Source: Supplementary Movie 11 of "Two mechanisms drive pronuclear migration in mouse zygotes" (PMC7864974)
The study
After fertilization, the paternal and maternal chromosomes become enclosed in two separate pronuclei. The authors inject mouse eggs with mRNAs encoding fluorescent markers, fertilize them in vitro, film the living zygotes by confocal microscopy, and perturb the cytoskeleton to learn how the pronuclei change position before the first division.

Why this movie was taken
It belongs to the experiments in which Spire2, a factor that starts new actin filaments, is overexpressed. One zygote is shown in a single panel. Magenta is H2B-mCherry, marking DNA (the pronuclei; the second polar body also contains maternal DNA). White is the overexpressed EGFP-Spire2; actin itself is not labelled. Male and female pronuclei are not labelled in the frames. Each frame is a maximum intensity projection of 13 slices, 5 µm apart, so depth is flattened. The printed clock runs from 0.00 h (pronuclear formation) to 8.25 h, over 34 frames, about 15 min apart. Scale bar 10 µm.

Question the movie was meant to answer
When Spire2 is overexpressed, how do the pronuclei move over time, and where is the Spire2 signal relative to them?

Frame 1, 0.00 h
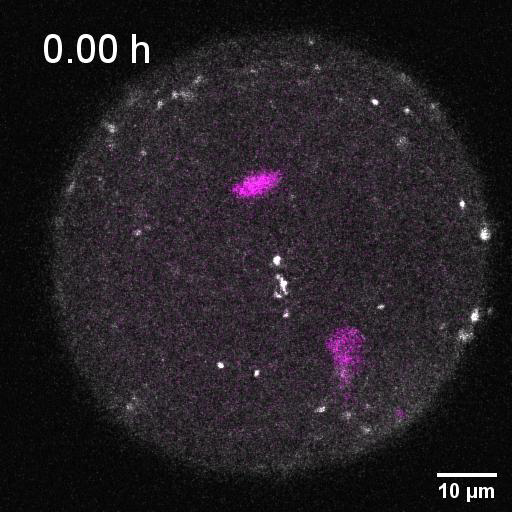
This is a living mouse zygote soon after fertilization, when sperm and egg chromosomes are being packed into separate pronuclei that must travel from the periphery toward the cell centre before the first division. Sperm chromatin induces an actin-rich bulge, the fertilization cone, that regresses by pronuclear formation (PMC2746308). Coarse centring of the pronuclei needs an F-actin/myosin-Vb meshwork in mouse zygotes (PMC4725770), and microtubules with dynein are a second candidate motor. Spire2 starts actin filaments together with formin-2 (PMC3128265) and can join myosin V on Rab11 vesicles (PMC5021521), so excess Spire2 tests whether vesicle-borne actin assembly drives pronuclei.

At time zero the chromatin is still in different states. H2B-mCherry marks one compact, elongated mass about 8 µm long, probably sperm chromatin, and a dimmer, rounder mass with a tail, probably maternal. The tail may be decondensing chromatin or second polar body DNA overlapping it in projection. A tiny separate H2B speck lies near the adjoining cortex. EGFP-Spire2 forms scattered puncta, many near the cortex, plus a short cluster between the two masses; they are probably vesicles or aggregates. Neither mass has a Spire2 coat yet.

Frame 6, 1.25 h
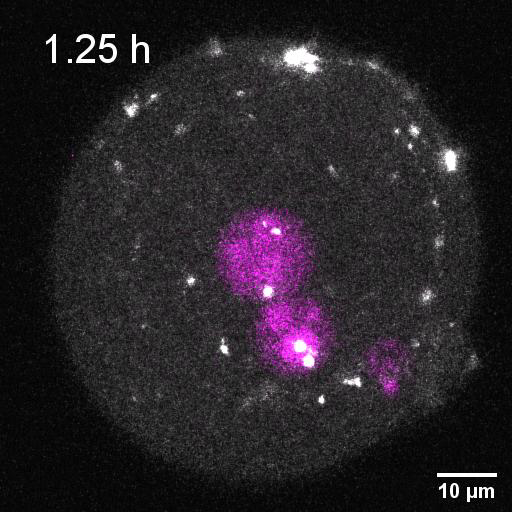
Both pronuclei have formed and are moving inward while they swell, and Spire2 is building up on the cortex behind the larger one. The compact mass rounded up within 15 minutes, then grew to about 16 µm and travelled roughly 12 µm to the zygote centre, so it is a pronucleus, probably male. The other, about 14 µm wide with lobed chromatin, lies next to the second polar body DNA, a dim H2B patch that has separated from it, and is probably female. A smaller, brighter H2B body touches that patch. Nuclear import and chromatin decondensation probably drive the swelling and dilute H2B.

The larger pronucleus moved at about 0.2 µm/min, while the other crept inward until the two overlapped in projection.

One EGFP-Spire2 cluster reached the cortex at 0.75 h on the side the larger pronucleus is leaving, and it has since widened into a patch; other clusters line the cortex beside it. This is where actin assembly would have to act to push the pronucleus inward, although microtubule transport could give the same direction and neither filament is labelled. Smaller clusters lie where the pronuclei meet or over them, without a coat.

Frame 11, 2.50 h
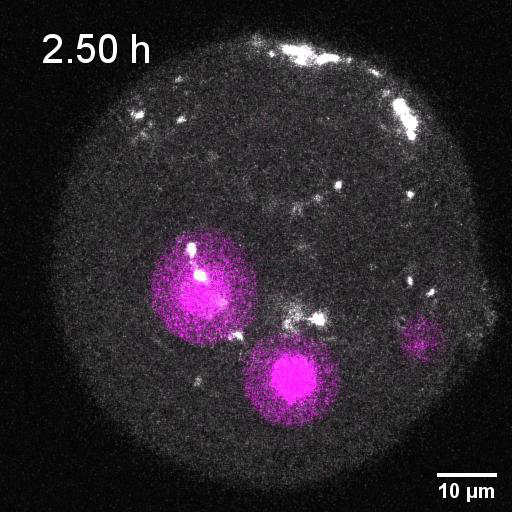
The pronuclei overshoot the zygote centre and keep moving away from the Spire2-rich cortex. The larger one passes through the centre and ends about 12 µm beyond it, with its fastest step in the last 15 minutes, while the smaller one goes from about 13 to 19 µm off-centre, toward the far cortex. The spacing between their centres grows from about 14 to 21 µm in projection. The polar body DNA shifts about 7 µm, so slight rotation may contribute but cannot explain this separation.

EGFP-Spire2 keeps accumulating on the cortex the larger pronucleus left: the first patch persists and a second, large one builds next to it by 2.00 h. Excess actin assembly from this side probably now outweighs the forces that would hold the pronuclei at the centre; without labelled actin, this is a guess. Other clusters lie near the centre-facing side of the smaller pronucleus from about 1.75 h, but they may sit on the cortex above or below it, and neither pronucleus is coated.

Both pronuclei keep swelling, to about 19 and 17 µm. H2B patches merge into one bright body in each, probably as nucleolar precursor bodies fuse; in mouse zygotes several small ones normally fuse into one (PMC6101414).

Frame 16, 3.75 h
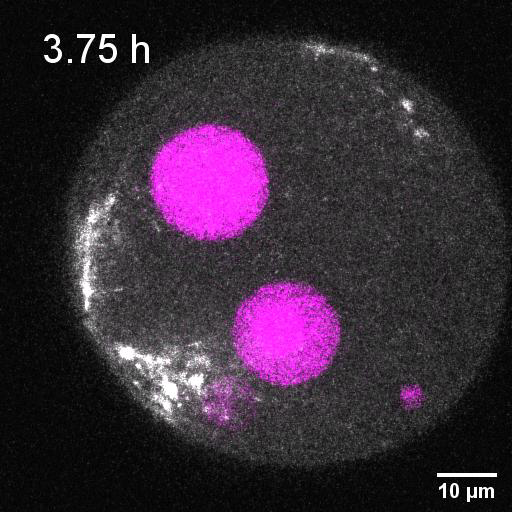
The overshoot ends and the pronuclei reverse, as Spire2 switches to the cortex they had approached. Both reach about 23 µm off-centre by 3.00–3.25 h, with the larger one's edge within a few micrometres of the cortex. They then turn back, and their midpoint falls from about 18 to 7 µm off-centre within 30 minutes. Their projected spacing widens from 21 to about 28 µm and then holds, so they are not yet meeting.

EGFP-Spire2 fades on the original cortex without those clusters moving far. From 3.25 h a new arc and speckled mass build on the cortex beside the displaced pronuclei, and cortical Spire2 thus changes sides at the same time as the pronuclei change direction. The new domain could assemble actin that pushes them back, but the order cannot be resolved at this frame rate and neither pronucleus gains a coat.

Part of the motion is probably cell rolling. The polar body DNA sweeps across the projected smaller pronucleus to its other side, and the nearest Spire2 mass travels with it. Rolling of the whole cell fits less well, because the Spire2 clusters on the opposite cortex keep their places; cortical flow or the polar body shifting over the surface could contribute.

Both pronuclei swell slightly, to about 21 and 19 µm, and H2B-mCherry fills the larger one, probably through continued synthesis and import.

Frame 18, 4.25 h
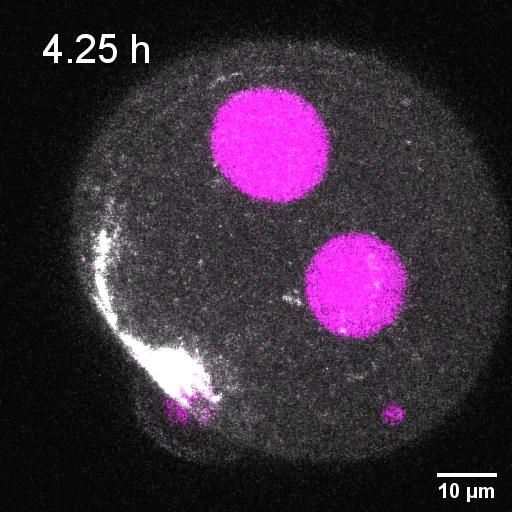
The pronuclei continue their return: the pair passes back over the zygote centre and on toward the side away from the new Spire2 domain. Both shift the same way, by about 12 and 14 µm, and their midpoint comes within 4 µm of the centre at 4.00 h before moving out again. They stay about 28 µm apart, so they are displaced together rather than drawn to each other. The polar body DNA moves about 6 µm the other way, so some rolling probably adds to this motion.

The second polar body comes into profile and bulges beyond the zygote outline around its dim DNA. EGFP-Spire2 is concentrated where it meets the zygote and along the adjoining cortex, and the bright area grows as the last clusters on the opposite cortex fade where they stand. Part of the brightening may reflect an edge-on view, but Spire2 has now clearly moved its main cortical site. That site lies behind the moving pronuclei, as expected if cortical actin assembly pushes them, though actin is not labelled.

One small Spire2 cluster lies beside the smaller pronucleus, but neither pronucleus is coated. H2B-mCherry fills the smaller pronucleus more evenly, probably through continued import.

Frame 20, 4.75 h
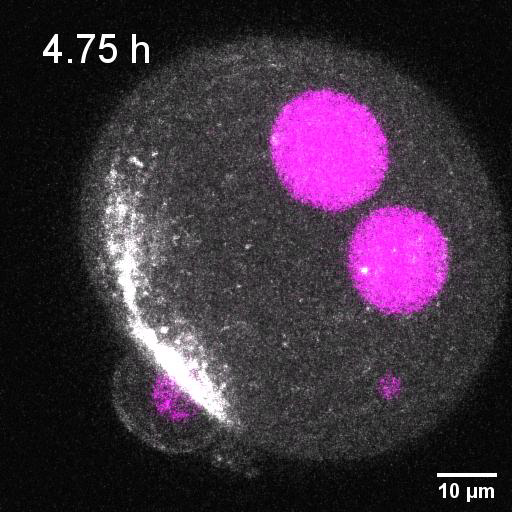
The pronuclei overshoot a second time, now on the side opposite the new Spire2 domain, while drawing together. Their midpoint moves from about 7 to 15 µm off-centre, directly away from the Spire2-rich cortex; the smaller pronucleus goes from about 12 to 17 µm off-centre. Both shift 8 to 10 µm while the polar body DNA moves only about 3 µm, so this is probably mostly migration, although a turn about an axis near the polar body could still add to it. Their centre-to-centre spacing narrows from about 28 to 25 to 21 µm, leaving at most a few micrometres between them. Dynein pulling along microtubules could drive this approach, with continued rolling as a possible source of foreshortening.

EGFP-Spire2 spreads from its compact mass into a line along the zygote–polar body boundary and a broader, punctate cortical band, together about 44 µm long. The puncta suggest vesicles. The band lies behind the retreating pair, so it is placed to push them off-centre by actin assembly, which this movie cannot show directly. The cluster beside the smaller pronucleus is gone by 4.50 h. Spots over that pronucleus may lie above or below it, and neither pronucleus has a coat.

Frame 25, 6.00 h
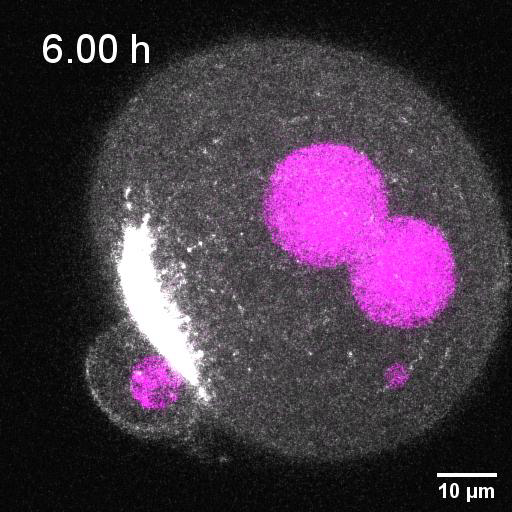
The second overshoot stops and the two pronuclei complete their approach, mainly because the larger one travels back inward. It moves about 9 µm at a steady 0.1 µm/min or so, roughly halving its distance from the zygote centre to about 10 µm, while the smaller one shifts only about 2 µm and remains eccentric. Their spacing falls from about 21 to 17 µm, with the outlines meeting by 5.25 h and the approach then levelling off. Because the smaller pronucleus and polar body DNA move so little, simple rolling explains this poorly; dynein-driven transport is a likely cause. The overlap shows apposition at most, since one may lie partly above the other; mouse pronuclei are not known to fuse.

EGFP-Spire2 withdraws toward the polar body, dimming away from it at 5.25 h and shortening from about 44 to 31 µm, while what remains becomes a thick, bright band. Spots over the smaller pronucleus fade and neither acquires a coat. The larger pronucleus moves closer to the band, so a bright Spire2 cortex does not by itself keep it away; the push may weaken as the domain shortens, or centring forces may grow.

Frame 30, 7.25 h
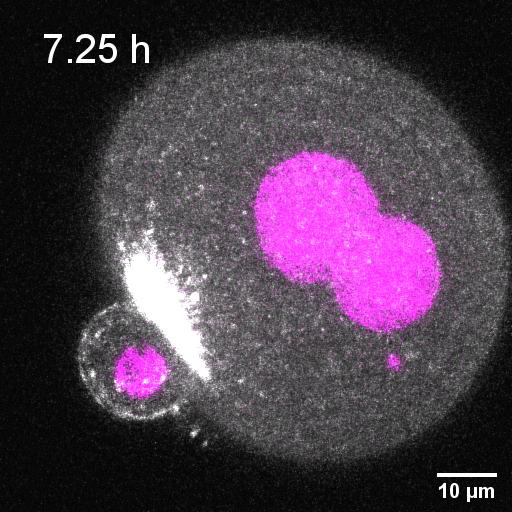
The apposed pronuclei now make a slow final approach to the zygote centre, and the smaller one joins the inward movement. Each moves about 3 µm closer to the centre, roughly 0.04 µm/min, and their spacing narrows from about 17 to 15 µm, mostly after 6.25 h. Dynein-driven transport could continue this slowly, though slight rolling or one pronucleus sliding over the other in depth could add to it. The pair remains off-centre, about 9 µm at its midpoint, and both outlines stay round, so there is no sign of fusion or entry into mitosis.

EGFP-Spire2 stays concentrated at the cortex beside the second polar body. The band's thickness fluctuates, but it shortens from about 31 to 26 µm, with puncta along its inner edge, while diffuse cytoplasmic signal keeps rising, probably from continued translation. The polar body's own rim gains Spire2 and bright puncta. The pronuclei remain uncoated, so cortical enrichment persists without perinuclear recruitment.

A small H2B body near the smaller pronucleus shrinks in projection from about 4.6 to 3.5 µm at 6.50 h and then stays small without dimming further. It could be a stray chromatin fragment or first polar body DNA, and a change in depth could explain the shrinkage.

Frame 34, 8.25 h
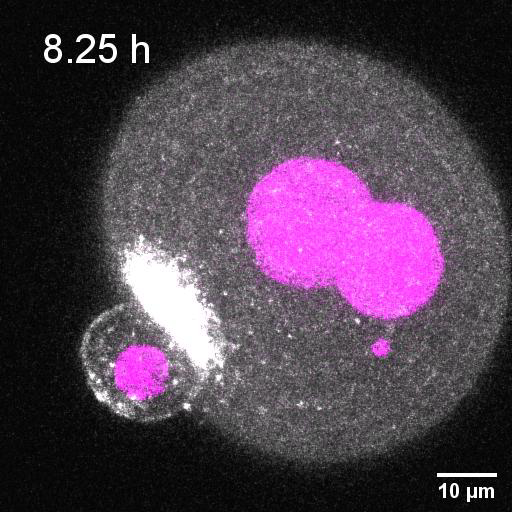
The pronuclei have nearly finished their approach, and the apposed pair now mainly turns in place. The spacing between their centres barely changes, remaining about 14–15 µm, and the midpoint stays about 9 µm off-centre. Meanwhile the line joining them swings by roughly 12°, as the smaller pronucleus slides about 2 µm and the larger about 1 µm the opposite way. The polar body DNA stays put, so in-plane whole-cell rotation is unlikely; uneven microtubule pulling or cytoplasmic flow could turn the pair, as could slight rolling about an axis near the polar body. Both H2B-filled outlines stay round, with no sign of chromosome condensation or mitotic entry.

EGFP-Spire2 remains banded at the cortex beside the polar body, its thickness fluctuating without a trend, and neither pronucleus has a coat. In this zygote, excess Spire2 therefore did not prevent pronuclear meeting, but the pronuclei reached it only after overshooting the centre to one side and then to the other.

The small H2B body brightens and enlarges slightly again, so its earlier shrinkage was probably a depth change rather than loss.

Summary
The zygote must bring its separate parental genomes together near its centre before the first division, using actin and, probably, dynein on microtubules. H2B-mCherry shows chromatin forming two pronuclei within the first hour. One, probably male, reached the centre at about 0.2 µm/min by 1.25 h, while Spire2 built up on the cortex behind it. Both pronuclei then overshot, reaching about 23 µm off-centre by 3.00–3.25 h. From 3.25 h Spire2 faded from the first cortex and a new domain formed on the cortex they had approached; the pronuclei reversed, passed the centre around 4.00 h and overshot to the other side, with their midpoint about 15 µm off-centre by 4.75–5.25 h. They drew together from 4.25 h, met in projection by 5.25 h, and moved back slowly, remaining about 9 µm off-centre and 14 µm apart at 8.25 h, without visible fusion or mitotic entry. The polar body changed position between 2.50 and 4.25 h, so the cell probably rolled somewhat, but Spire2 clusters on the opposite cortex kept their places, so rolling alone explains the reversal poorly.

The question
With excess Spire2, the pronuclei did not stop at the centre: they overshot it, reversed, overshot on the other side, and only then came together. The main Spire2 signal was cortical and repeatedly lay on the side the pronuclei were moving away from. It did not coat them; clusters near or over them were brief. A companion zygote overexpressing EGFP-Spire2 also overshot away from its Spire2-rich cortex and recentred as that signal dispersed, whereas the control pronuclei in another companion movie moved inward without crossing the centre. This fits cortical actin assembly pushing the pronuclei from behind. The fit is a correlation: actin is not labelled, depth is flattened, some rolling occurred, and from 4.75 h the larger pronucleus moved back toward a still bright band.

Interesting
First, Spire2 changed cortical sides within about 30 minutes, just as the pronuclei turned back. Pronuclei nearing a cortex may recruit Spire2 vesicles there and so trigger their own reversal; confidence is moderate, because the new domain also adjoins the polar body, where meiotic cortex could hold Spire2. Imaging F-actin, Rab11a and Spire2 in 3D at shorter intervals, with an actin-binding-deficient Spire2 mutant, would test this.

Second, a small H2B body is present beside the maternal chromatin from the start, grows to about 4 µm, and comes closer to the smaller pronucleus, from about 22 µm (4.25 h) to 15 µm (8.25 h) in projection. It may be a micronucleus from a chromosome lagging in meiosis II, rather than first polar body DNA, with low to moderate confidence. Lamin, centromere and membrane labels in 3D, plus dynein inhibition, would test its identity and transport.

Third, polar body DNA becomes a round, roughly 10 µm body while Spire2 accumulates at the polar body's rim (6.00–8.25 h). The polar body may be forming a nucleus and retaining an active cortex; confidence is moderate for the first and low for the second. Nuclear import and F-actin reporters would test these.

